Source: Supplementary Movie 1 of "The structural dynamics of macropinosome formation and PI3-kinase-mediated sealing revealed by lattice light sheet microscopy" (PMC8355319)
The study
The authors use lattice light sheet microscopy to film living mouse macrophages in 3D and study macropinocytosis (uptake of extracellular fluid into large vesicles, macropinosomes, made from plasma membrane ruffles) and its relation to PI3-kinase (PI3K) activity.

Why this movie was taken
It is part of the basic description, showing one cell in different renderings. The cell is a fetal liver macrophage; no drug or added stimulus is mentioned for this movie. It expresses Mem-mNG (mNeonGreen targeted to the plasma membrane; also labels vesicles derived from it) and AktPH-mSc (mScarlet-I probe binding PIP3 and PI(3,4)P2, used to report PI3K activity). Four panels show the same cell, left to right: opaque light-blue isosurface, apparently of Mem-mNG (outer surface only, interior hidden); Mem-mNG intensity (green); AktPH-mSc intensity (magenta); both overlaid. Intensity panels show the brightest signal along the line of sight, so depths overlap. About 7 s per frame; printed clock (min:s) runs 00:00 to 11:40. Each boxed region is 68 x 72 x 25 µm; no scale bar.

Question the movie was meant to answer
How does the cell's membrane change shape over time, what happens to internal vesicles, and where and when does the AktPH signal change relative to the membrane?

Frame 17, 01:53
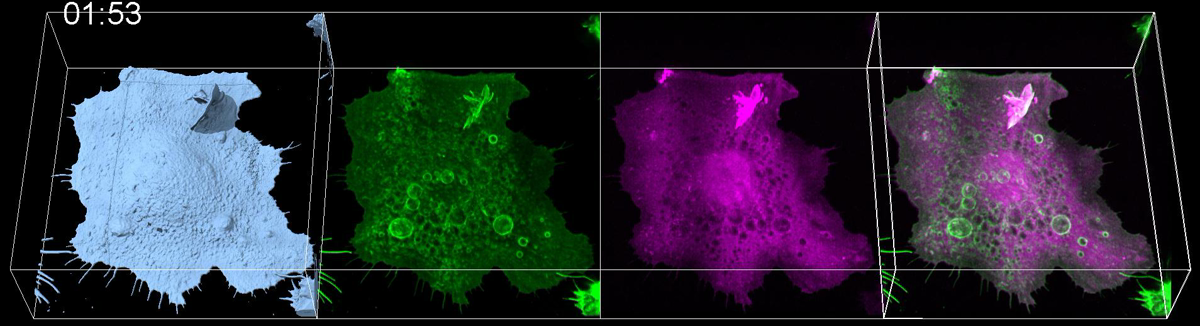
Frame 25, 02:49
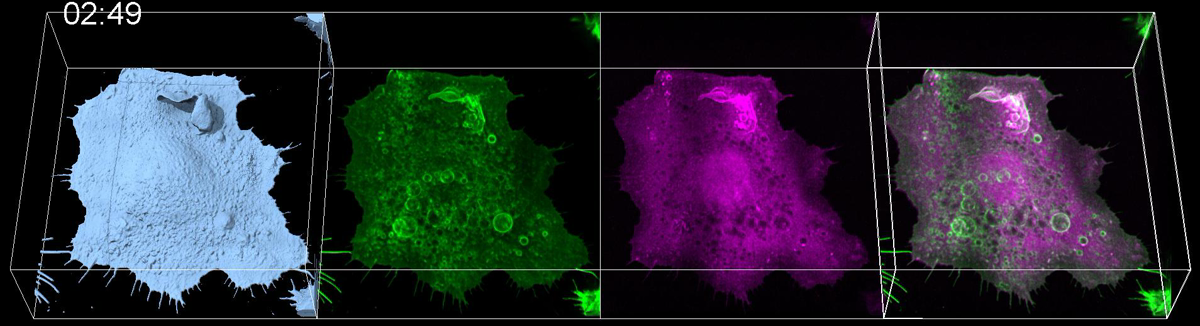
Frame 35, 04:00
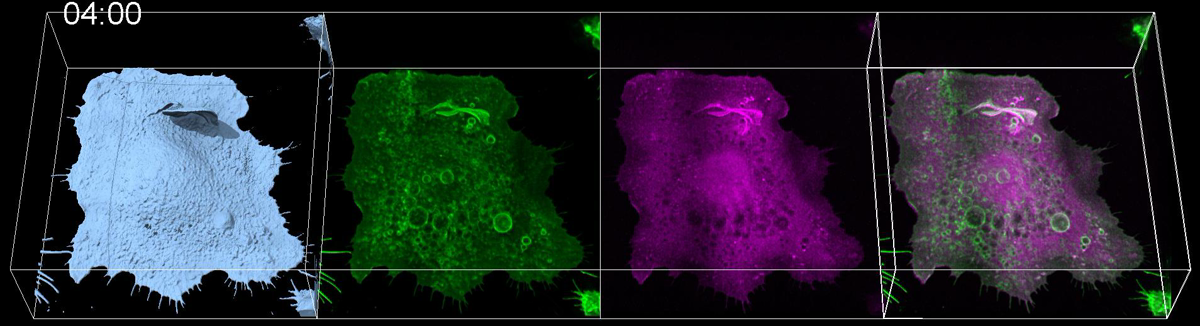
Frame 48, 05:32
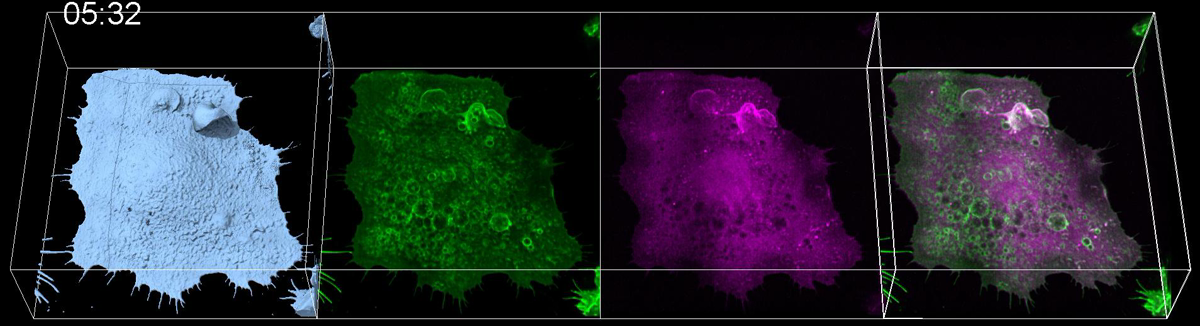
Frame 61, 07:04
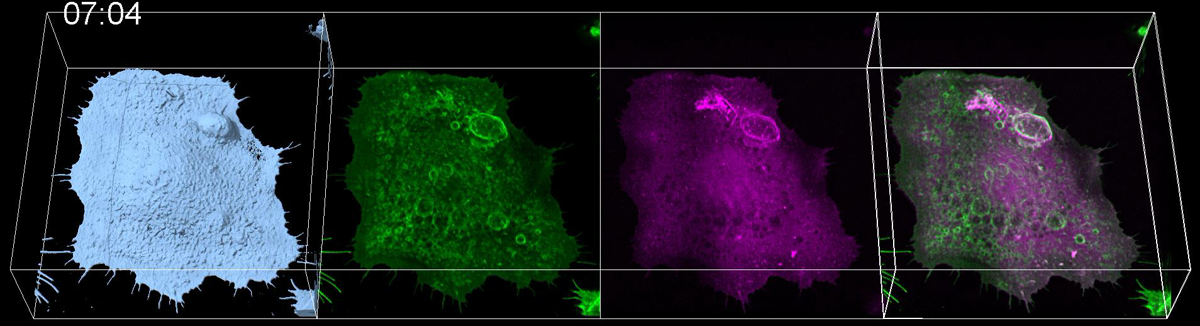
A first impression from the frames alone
A branching AktPH flare on small internal structures about a minute after the ruffle above them has gone. Seen: the mound is off the surface by 03:25. A compact, branching AktPH cluster appears at about 04:29, peaks near 05:00 and has largely faded by 05:32, with little matching Mem-mNG. The clearest Mem-mNG ring beside it stays AktPH-negative. Inference: PI3K lipids were made transiently on tubules, small vesicles or hidden folds. The branched shape fits tubules or a cluster of fusing vesicles, and the event may be an earlier, smaller version of the late wave on the large vesicle.

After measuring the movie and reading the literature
A brief branching lipid flare beside macrophage vesicles
In one macrophage, just as a small fluid-filled vesicle drops out of view, a branching structure bright for a signalling-lipid probe appears at the same spot for about a minute and then breaks into dots, though it is not shown that one becomes the other.

What cannot be tested comes first: there are no slices through this event, so whether the bright structure joins the surface, the ruffle or a vesicle is unknown. It is one event in one cell.

A ruffle on this macrophage makes several macropinosomes between about 01:46 and 02:35. They light up with AktPH, the expected post-closure response, and fade (Movie 8, same cell). By frame 34 two Mem-mNG rings, A and B, lie side by side while a second ruffle rises behind them.

The reported flare is real. AktPH rises at the site from 04:29, peaks at 04:57 at about four times cytosol, and is nearly gone by 05:39. It is branched, extends a thin process, then breaks into dots. Drift, splicing and saturation do not explain it. Mem-mNG is not simply missing: the first core is twice cytosol, falling to 1.2 times.

Of the two rings, B is last seen at frame 38 and gone at 39, where a diffuse AktPH patch appears; A persists. At the flare's peak the surface shows no matching ridge or pit, and two-view parallax places the cluster near ring depth, though that method was not calibrated. I therefore favour, at about 0.40, internal membrane left by B forming AktPH-positive tubules.

Several results count against it. A rod joined to the ruffle base reaches the site before B goes. A second branched cluster, at frames 58-68, follows the same course where a ruffle had flattened, with partly matching Mem-mNG and no ring lost. A large lower-left ring changes shape with only faint two-frame AktPH streaks. Slight surface darkening at frame 44 leaves room for a pit. Ring A's apparent growth, which would suggest fusion, is within scatter. Membrane folded in from the ruffle base is therefore almost as likely (0.35).

Repeats: none of the other movies opened gives an independent case; Movie 3 shows one blob-to-rod change. The link to the late wave on the large vesicle is an analogy only, since that vesicle stays intact.

The paper reports post-closure AktPH and mentions tubulation in passing. Fig. 3 begins just after this event, and Supplementary Fig. 1 shows another. In neutrophil phagosomes, PHAkt-positive tubules and returning PHAkt pulses are already described. This is best filed as a single macropinosome case of that known kind.

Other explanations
1. Membrane from the ruffle base: folds or tiny newly sealed macropinosomes with ordinary post-closure AktPH (about 0.35). For: the rod at frames 34-38; the second cluster at a flattened ruffle; the paper describes small ruffles fusing at ruffle bases. Against: no surface relief at the peak; branched, not ring shaped.
2. Incomplete sealing: B keeps a neck or re-opens and AktPH returns (about 0.12). For: the neutrophil phagosome precedent, weak surface darkening at frame 44. Against: no opening resolved.
3. Flat or ventral plasma-membrane patch (about 0.08). For: weak late Mem-mNG. Against: fragments among vesicles; parallax near ring depth (weak).
4. Base of the open cup or projection overlap (about 0.05). Against: separated from the cup in two viewing angles, with its own time course.

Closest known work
Nearest opened: PMC12444860 (passages). In zebrafish neutrophils PHAkt-eGFP surges after phagosome closure, thin PHAkt-positive tubules extend from phagosomes, and about 12% of phagosomes lose and regain PHAkt in pulses ascribed to re-opening. Same: same kind of probe, tubules, return after fading. Differs: phagosomes, neutrophils, and the pulsing vesicle persists. Left as possibly new: a branched AktPH flare at a macropinosome's site as the ring is lost, one event.
PMC8355319 (source, opened): post-closure AktPH and a mention of tubulation.
Search abstracts only, not opened: PMC8325962, JIP4/Phafin2 tubules on macropinosomes (PI3P); PMC8203412, Rab10 tubules from unclosed cups in RAW264 cells; PMC9630563, macropinosomes fragment into tubules and small vesicles.

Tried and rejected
Drift, splicing, saturation and channel spill do not explain the flare. The main-movie rectangle in a check was contaminated by the ruffle and replaced. The first surface overlay used a panel offset at the edge of its search; the wider search gave 15 px, and the test was redone around that value. Sizing A-B fusion by radius: too noisy. Depth by parallax: compatible with ring depth but uncalibrated. Requiring a vanishing ring for such clusters: rejected by frames 58-68. Micrometre sizes not given because Movie 5's stated box did not agree with rough pixel scaling. Literature searches gave no exact match.

